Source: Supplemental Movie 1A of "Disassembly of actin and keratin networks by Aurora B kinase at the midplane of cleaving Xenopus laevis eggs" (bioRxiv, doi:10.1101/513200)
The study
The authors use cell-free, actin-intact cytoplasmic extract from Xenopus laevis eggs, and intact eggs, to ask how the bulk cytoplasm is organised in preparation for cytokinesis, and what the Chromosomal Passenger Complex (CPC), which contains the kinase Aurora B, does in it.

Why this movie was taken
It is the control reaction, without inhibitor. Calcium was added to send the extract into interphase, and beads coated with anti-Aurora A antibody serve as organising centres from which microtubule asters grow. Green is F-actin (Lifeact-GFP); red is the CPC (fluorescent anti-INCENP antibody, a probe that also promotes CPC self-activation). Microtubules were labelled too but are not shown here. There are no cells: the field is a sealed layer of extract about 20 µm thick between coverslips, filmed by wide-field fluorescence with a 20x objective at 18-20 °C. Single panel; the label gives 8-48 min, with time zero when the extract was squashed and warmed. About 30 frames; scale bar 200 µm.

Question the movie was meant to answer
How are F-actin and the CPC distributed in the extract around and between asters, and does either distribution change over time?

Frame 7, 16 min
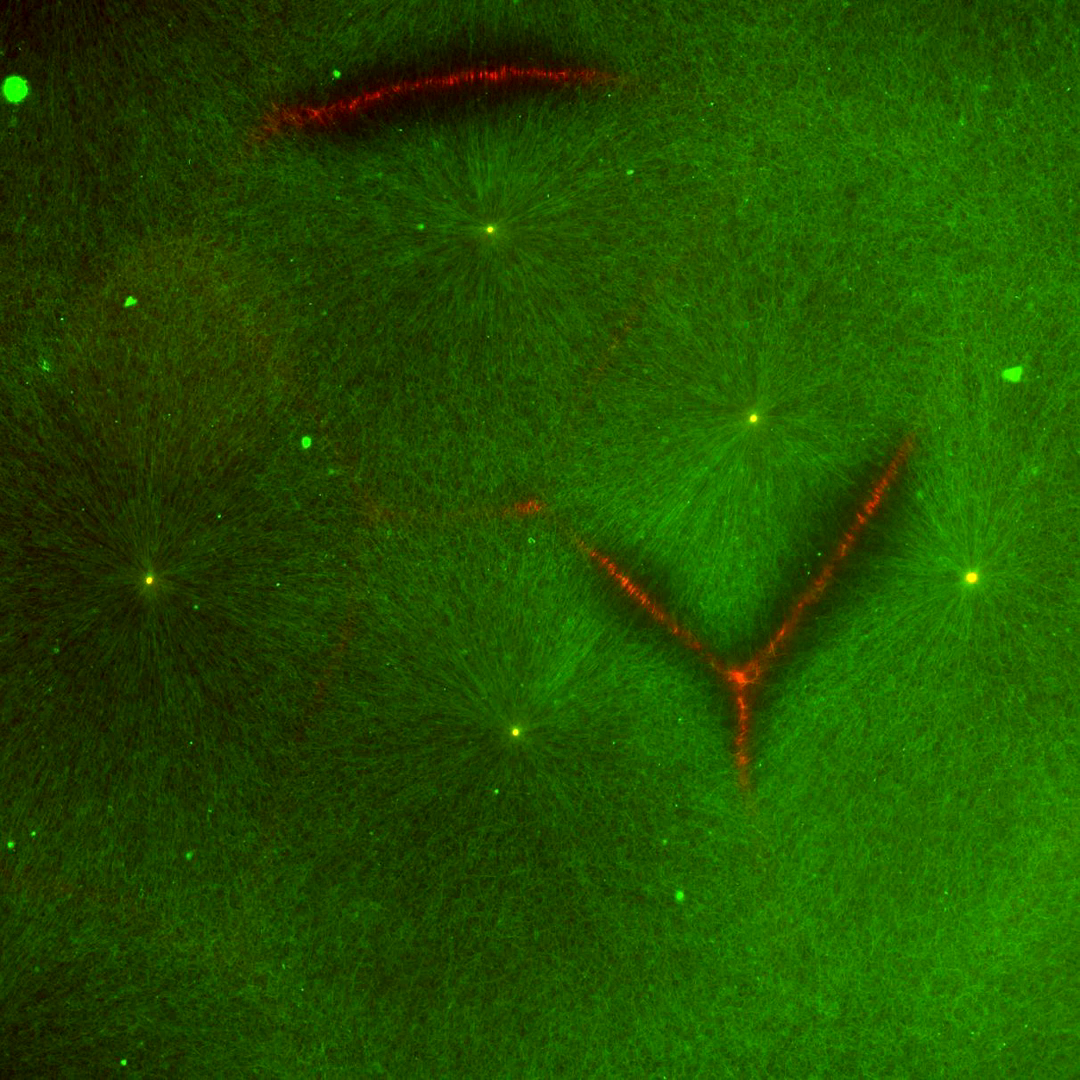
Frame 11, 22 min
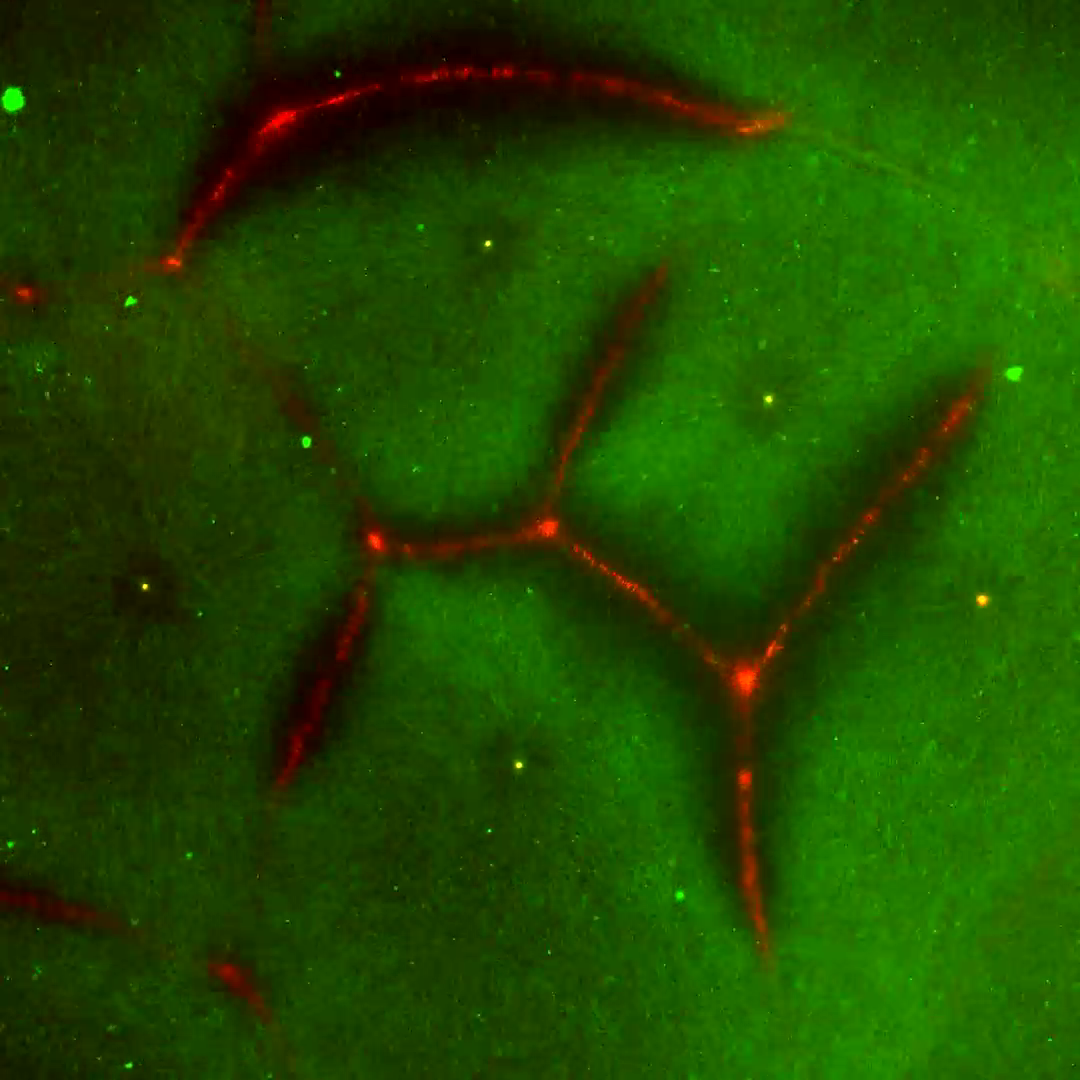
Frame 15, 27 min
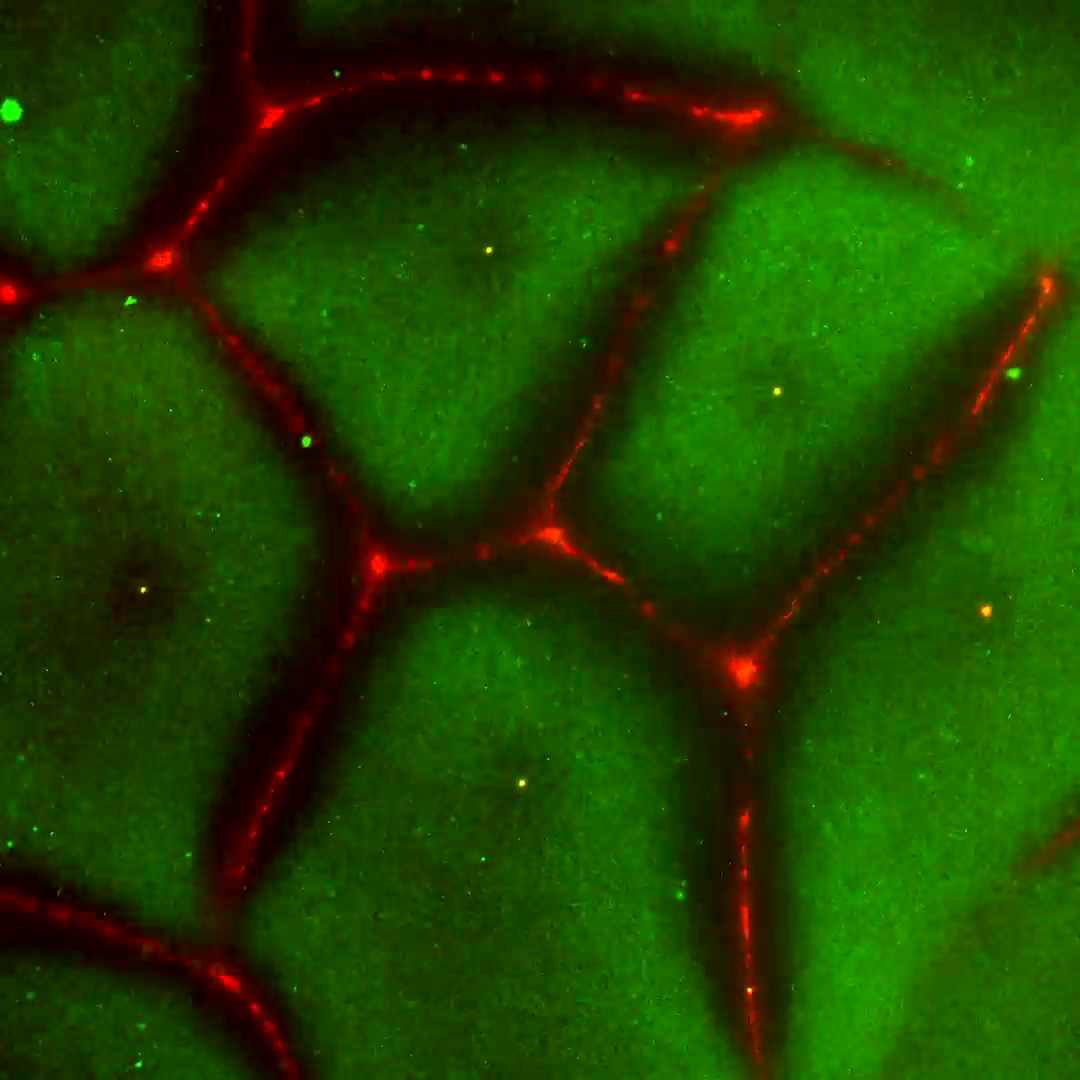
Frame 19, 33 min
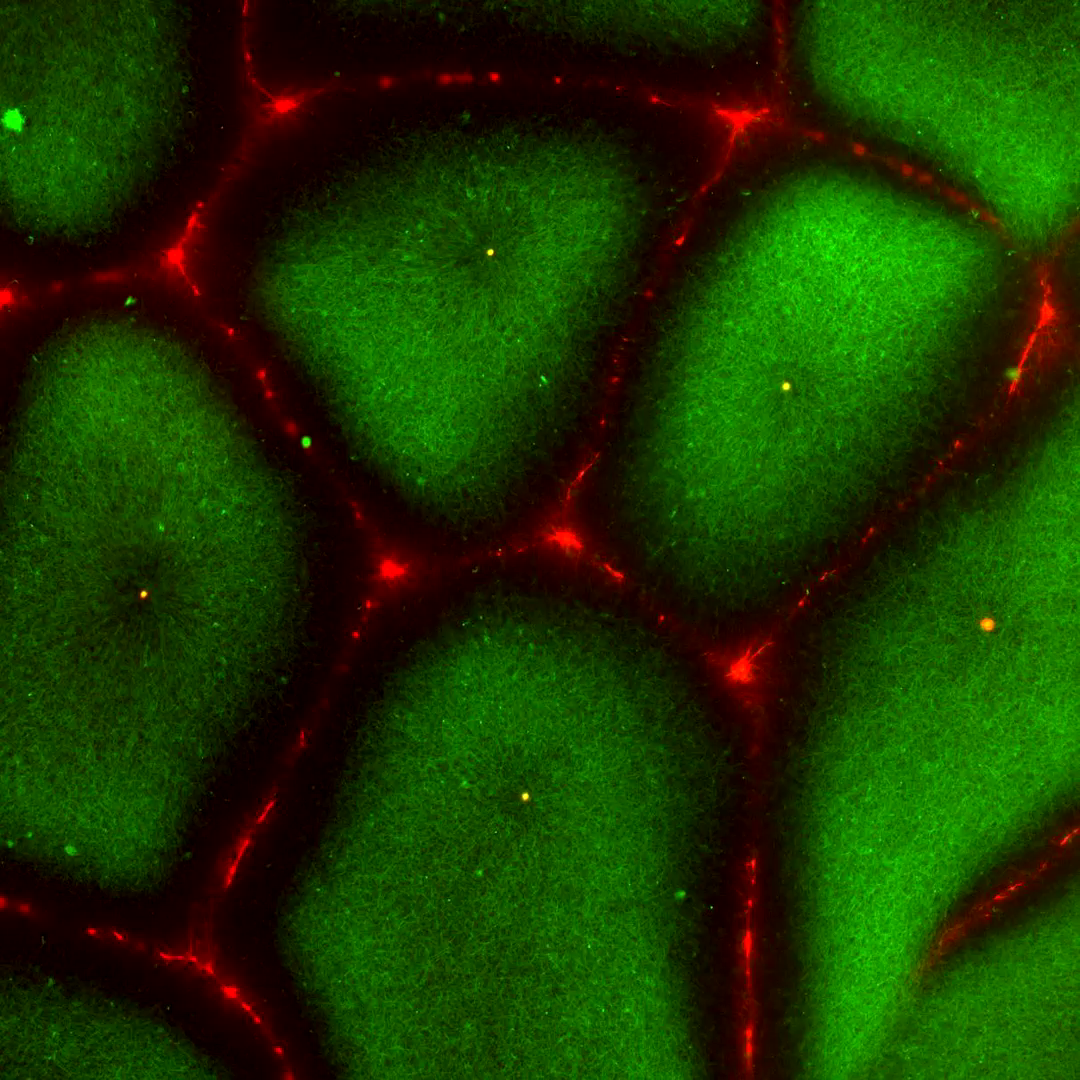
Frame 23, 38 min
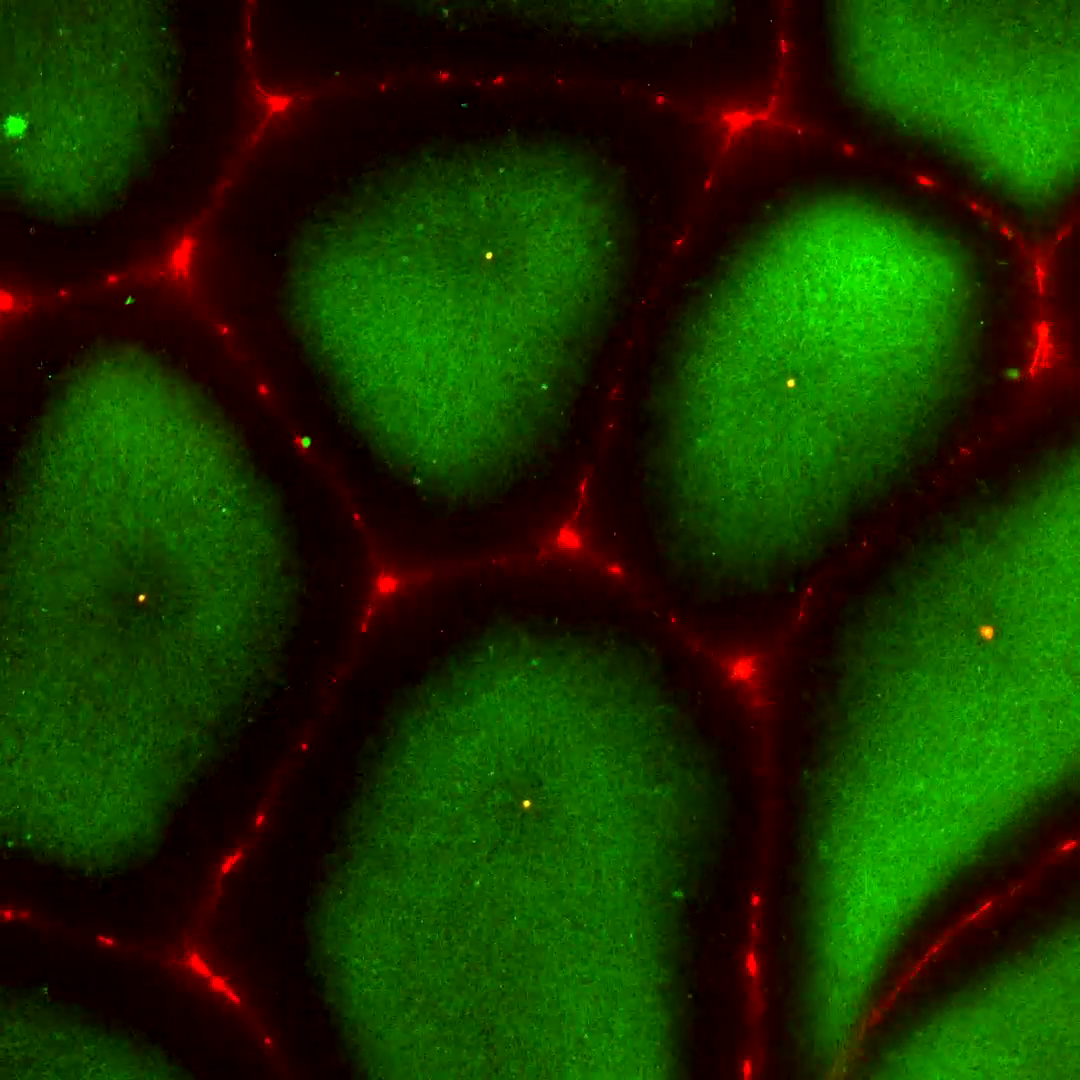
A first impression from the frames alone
Strong CPC spreads along pre-existing faint boundaries as a front, with an actin gap opening behind the tip. Seen: boundaries pass from a long-lasting faint CPC state to a strong state, with the strong part advancing at about 15-25 µm/min and a tapered actin gap trailing the tip. Inference: two distinct states and a travelling front suggest bistable Aurora B self-activation spreading along aligned microtubules. This could carry a cleavage signal across a very large egg. The activating anti-INCENP probe may exaggerate it.

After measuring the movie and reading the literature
Cleavage-signal complex strengthens along pre-marked faint boundaries
In one field of frog egg extract, the kinase complex that marks future cleavage planes first appeared faintly along borders between microtubule asters and then turned strong as an edge moving at roughly 11-18 µm/min on seven of nine borders traced, with actin lost a few minutes later; what drives the edge is untested.

No independent movie repeated this front, and the tests that would show its cause (a kinase sensor, a block ahead of the edge, a non-activating probe) cannot be run here. What follows describes one field.

A frog egg must carry a cleavage signal hundreds of micrometres. The authors propose that the chromosomal passenger complex (CPC) does so by activating itself along microtubule bundles between asters. Does this movie show such spreading?

The pattern is real. By frames 4-6 faint CPC lines outline several aster borders, with 3-8 grey levels of contrast against a mean of 1.6 in aster interiors; the faintest ends are marginal. Strong CPC then appears at a few sites and its edge moves. On 7 of 9 traced lines a stretch could be fitted, with speeds of 10.7-18 µm/min that are only roughly constant. The first reader's 15-25 µm/min reflects the movie label: by eye, figure panels at 18, 28 and 48 min match frames 6, 11 and 21, so frames are 2 min apart. Actin falls by 40% a median 2-3 min after strong CPC on 6 of 7 segments, but with almost no delay on the seventh.

The cause is divided. On 3 of 7 segments the wait between faint and strong lengthens along the line, reaching 14-19 min, which a fixed delay after contact does not explain. On another 3 of 7, faint and strong edges advance nearly together, as moving contact plus fixed delay predicts; the last is unstable. Comparing points equally far from the beads on either side of closest approach, 2 of 5 boundaries are clearly asymmetric, 2 are symmetric and 1 is mixed. Both asymmetric boundaries are late at their upper-right ends, so a field gradient or varying overlap could also be responsible. Some interior stretches ignite beyond a gap, so ignition is often local. I give neighbour-driven spread about 40% and moving contact with local maturation about the same.

Elsewhere, movie 3A shows faint lines maturing in patches almost together and 3C looks similar by eye. One barasertib field shows no CPC line by eye, which bears on recruitment, not on bistability.

The paper states the spreading model and shows extending lines in Fig 1A, but in what I read gives no speed, faint state or delay. Aurora B bistability and a trigger wave on chromatin are published (PMC4798973). The remainder is a single-field measurement of a known kind of behaviour, made with a probe known to promote CPC activation.

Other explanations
1. Moving aster contact plus a locally fixed maturation delay, about 40%. For: faint vs strong slopes 2.0 vs 2.8, 2.1 vs 3.0 and 3.1 vs 3.1 frames per 100 µm on lower stem, short left line, top arc; 2 of 5 boundaries symmetric. Against: lengthening wait on 3 of 7 segments and clear asymmetry on 2 of 5 boundaries; pooled onset vs bead distance R2 0.16.
2. Maturation rate set by overlap angle, microtubule density, layer thickness or a field gradient, about 17%. Both asymmetric boundaries are late at their upper-right ends, which a field gradient would give. Not excluded.
3. Display or segmentation artefact, under 3%: large contrast rises occur on different lines at different frames.
4. Simultaneous strengthening along each boundary: rejected for this field, but close to what 3A shows.
5. Probe effect: anti-INCENP promotes CPC auto-activation and may create or speed the edge; untested, and compatible with any of the above.
'Overlap forming only at the moving tip' is unlikely where faint CPC precedes strong by many minutes, but overlap itself was only judged by eye in 1B.

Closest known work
Nearest opened: PMC4798973 (passages): Aurora B-phosphatase bistability and hysteresis in vitro, and linear time-distance spread of Aurora B phosphorylation along chromatin in HeLa cells, called a trigger wave. Same: a switch-like signal advancing at roughly constant rate. Differs: chromatin, small scale, activity sensor; here CPC recruitment on aster borders over hundreds of µm with no activity readout. Left as new: the speed of the strong edge, the faint pre-state with its wait, and the CPC-to-actin delay, in one field.
PMC7759381 (passages): same extract, CPC-positive zones that disassemble actin; no front kinetics in those passages. PMC13640693 (passages): Aurora B fluidises the midplane; no CPC front measurement in those passages. PMC5207775 (abstract only): asters expand as travelling waves, relevant to rival 1.
Mitchison and Field 2017, Field et al. 2015, Nguyen and Groen et al. 2014: known only through the source's account, not found in my searches, not opened; an earlier measured CPC front cannot be excluded.

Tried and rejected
A first kymograph with a per-pixel maximum search missed faint slanted lines and was replaced by a smooth dynamic-programming trace with interior null lines. I first took the short left line as evidence for spread from a junction; the frame-5 geometry in a check puts its nearest point to the later aster at that same end, so it is withdrawn. Pooled onset vs bead distance gave 26 µm/min with R2 0.16 and was not used as an aster speed. Microtubule arrival could not be timed, since texture rises only with bright bundles. Registration of 1A to 1B failed; shared coordinates rest on beads and lines coinciding by eye. The barasertib ridge score was too noisy to be a quantitative null.

